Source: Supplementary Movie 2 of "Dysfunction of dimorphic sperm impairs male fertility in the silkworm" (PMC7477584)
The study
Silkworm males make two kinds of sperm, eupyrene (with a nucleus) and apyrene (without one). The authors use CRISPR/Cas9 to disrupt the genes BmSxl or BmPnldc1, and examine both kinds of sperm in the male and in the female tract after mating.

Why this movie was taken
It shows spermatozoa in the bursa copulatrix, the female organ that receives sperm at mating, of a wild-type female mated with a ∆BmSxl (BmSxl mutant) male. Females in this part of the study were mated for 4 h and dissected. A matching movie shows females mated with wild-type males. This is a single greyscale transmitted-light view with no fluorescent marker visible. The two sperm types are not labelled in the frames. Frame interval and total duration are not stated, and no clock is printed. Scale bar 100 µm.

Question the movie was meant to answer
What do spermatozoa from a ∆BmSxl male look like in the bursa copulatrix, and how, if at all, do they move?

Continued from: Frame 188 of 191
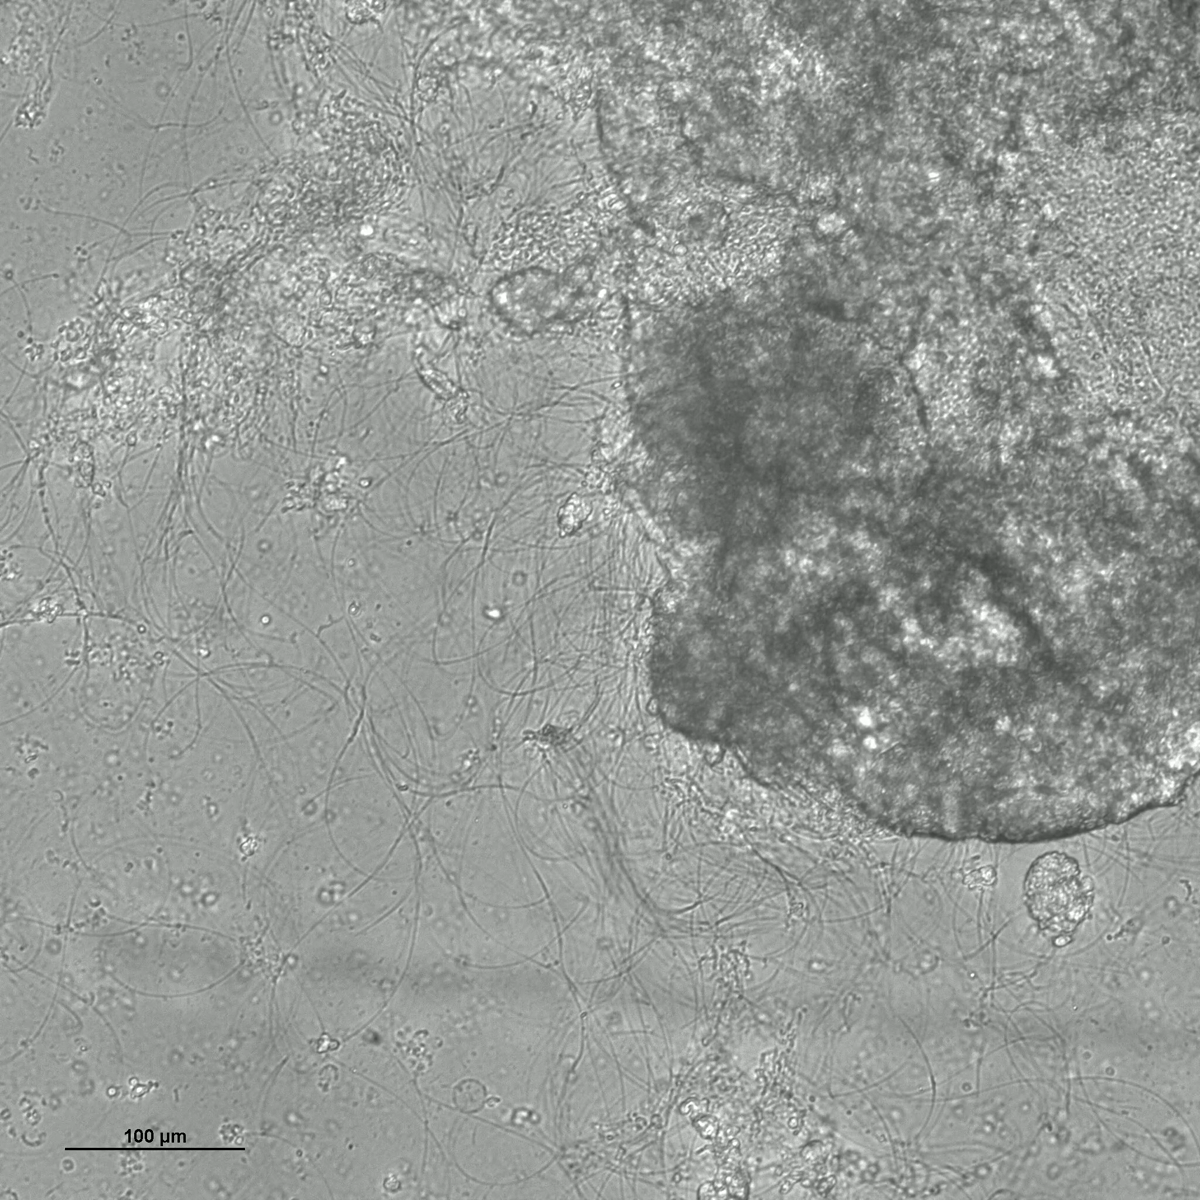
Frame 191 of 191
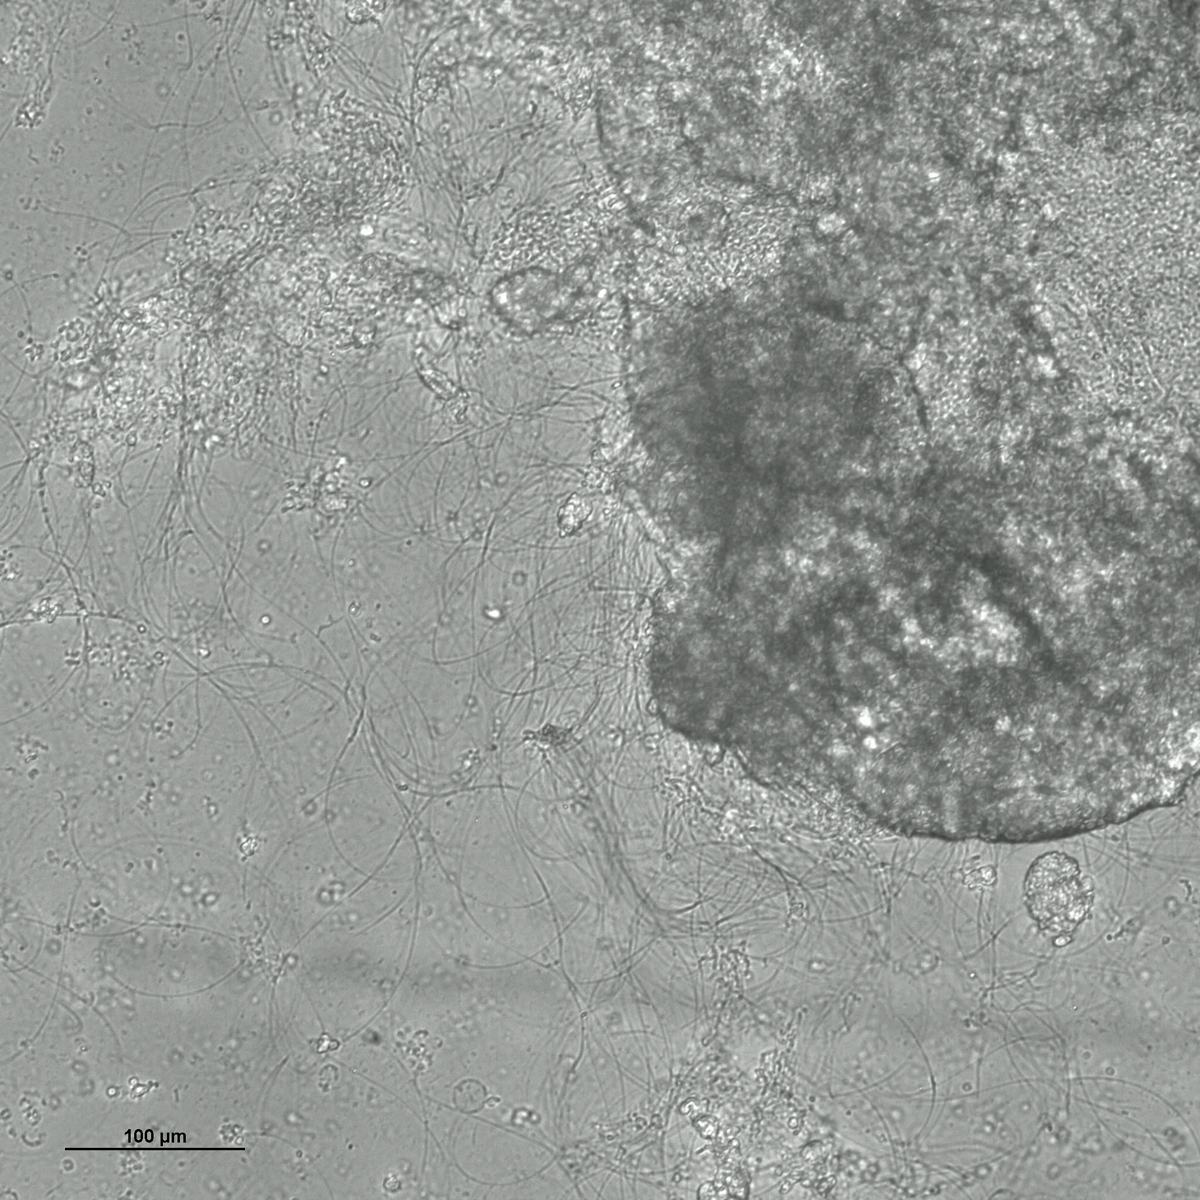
The sperm from the ∆BmSxl male end the recording quiescent. The forked strand, the lone arcs and the tails radiating from the small granular clump keep their bends and contacts. These last frames are nearly repeats of one another, so they add almost no new time; the lack of late activation rests on the preceding stretch. Transfer to the female has put sperm in the bursa, but nothing resolvable here is swimming or mixing the contents.

Over the whole recording the small free particles in the open fluid have wandered, the freest by up to about 5 µm, in mostly unrelated directions. The fluid between the tails is thus not a stiff gel, at least away from the dense mass, and a stiff secretion is a weak explanation for the still lone tails there. Tails stuck to glass or to clumps, inactive flagella, failed activation or fuel supply, and handling remain possible. Adding ATP to demembranated sperm could help separate these: renewed beating would point to lack of activation or fuel, while continued stillness would favour an axonemal fault.

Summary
In normal silkworm matings, male secretions activate apyrene sperm in the bursa. Their beating is thought to stir the contents, helping eupyrene bundles separate and sperm move on toward the spermatheca. Here, sperm from a ∆BmSxl male have reached the female but none resolvable is beating. From frame 1, long tails lie as single arcs, loose strands and fans beside a dense mass, probably bursa tissue or packed spermatophore contents. The forked strand, the fan below the granular clump and most lone arcs keep their bends and crossings at frames 41, 114, 156 and 191, to within about half a micrometre. No travelling wave, swimming, late activation or further strand separation appears. What does move are small free particles in the open fluid, which wander in mostly unrelated directions, the freest by up to about 5 µm over the recording. This is probably thermal motion, and it shows that the open fluid is not a stiff gel. Large clumps and vesicles mostly hold their places, so nothing is vigorously mixing the fluid. Real times are unknown because no frame interval is given, and nearly half of the frames repeat the one before.

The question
Sperm from the ∆BmSxl male appear as long, thin, smoothly curved filaments, many single and others in loose strands, and the resolvable ones do not move. The answer is clear for well-resolved tails and partial for the faintest, where slight bending cannot be excluded. In the matching wild-type movie, over a similar number of frames, tangles of thin, kinked filaments writhe continuously while long, smooth arcs like those seen here shift only modestly. In the movie of a ∆BmPnldc1 mating, where eupyrene sperm are defective, the moving filaments are mainly thin and kinked. The long arcs in the ∆BmSxl field are therefore probably eupyrene, and what it lacks is the active, apyrene-like population. That fits earlier reports that Sxl-mutant males transfer no detectable or few apyrene sperm and that their eupyrene sperm fail to migrate (PMC10926456). It remains inference: the filaments are unlabelled, and immotile apyrene sperm, tails stuck to glass or damage in this one preparation cannot be excluded.

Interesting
First, many sperm lie apart although almost none move. Separation may therefore not need continuing motility, perhaps because proteases loosen bundles, but dissection could have spread them. I am moderately sure of the dispersal and unsure of its cause. Nuclear staining of intact, fixed bursae at several times after mating would show whether bundles open in place. Nuclear shape would have to be scored too, because Sxl-mutant apyrene bundles can fail to eject their nuclei (PMC12956816).

Second, several tails converge on small granular clumps. Secretion may glue sperm there, or the clumps may be remnants of bundles. The association is fairly clear, but attachment is unproven. Gentle flow would test anchoring, while nuclear and membrane stains would look for sperm heads or cyst remnants.

Third, a rounded granular body, roughly 40–50 µm long, sits beside the dense mass and keeps its form. It could be a cell cluster, a secretion globule or an unopened sperm package; I am unsure which. DNA, membrane and tubulin staining, compared with wild-type matings, would distinguish these.

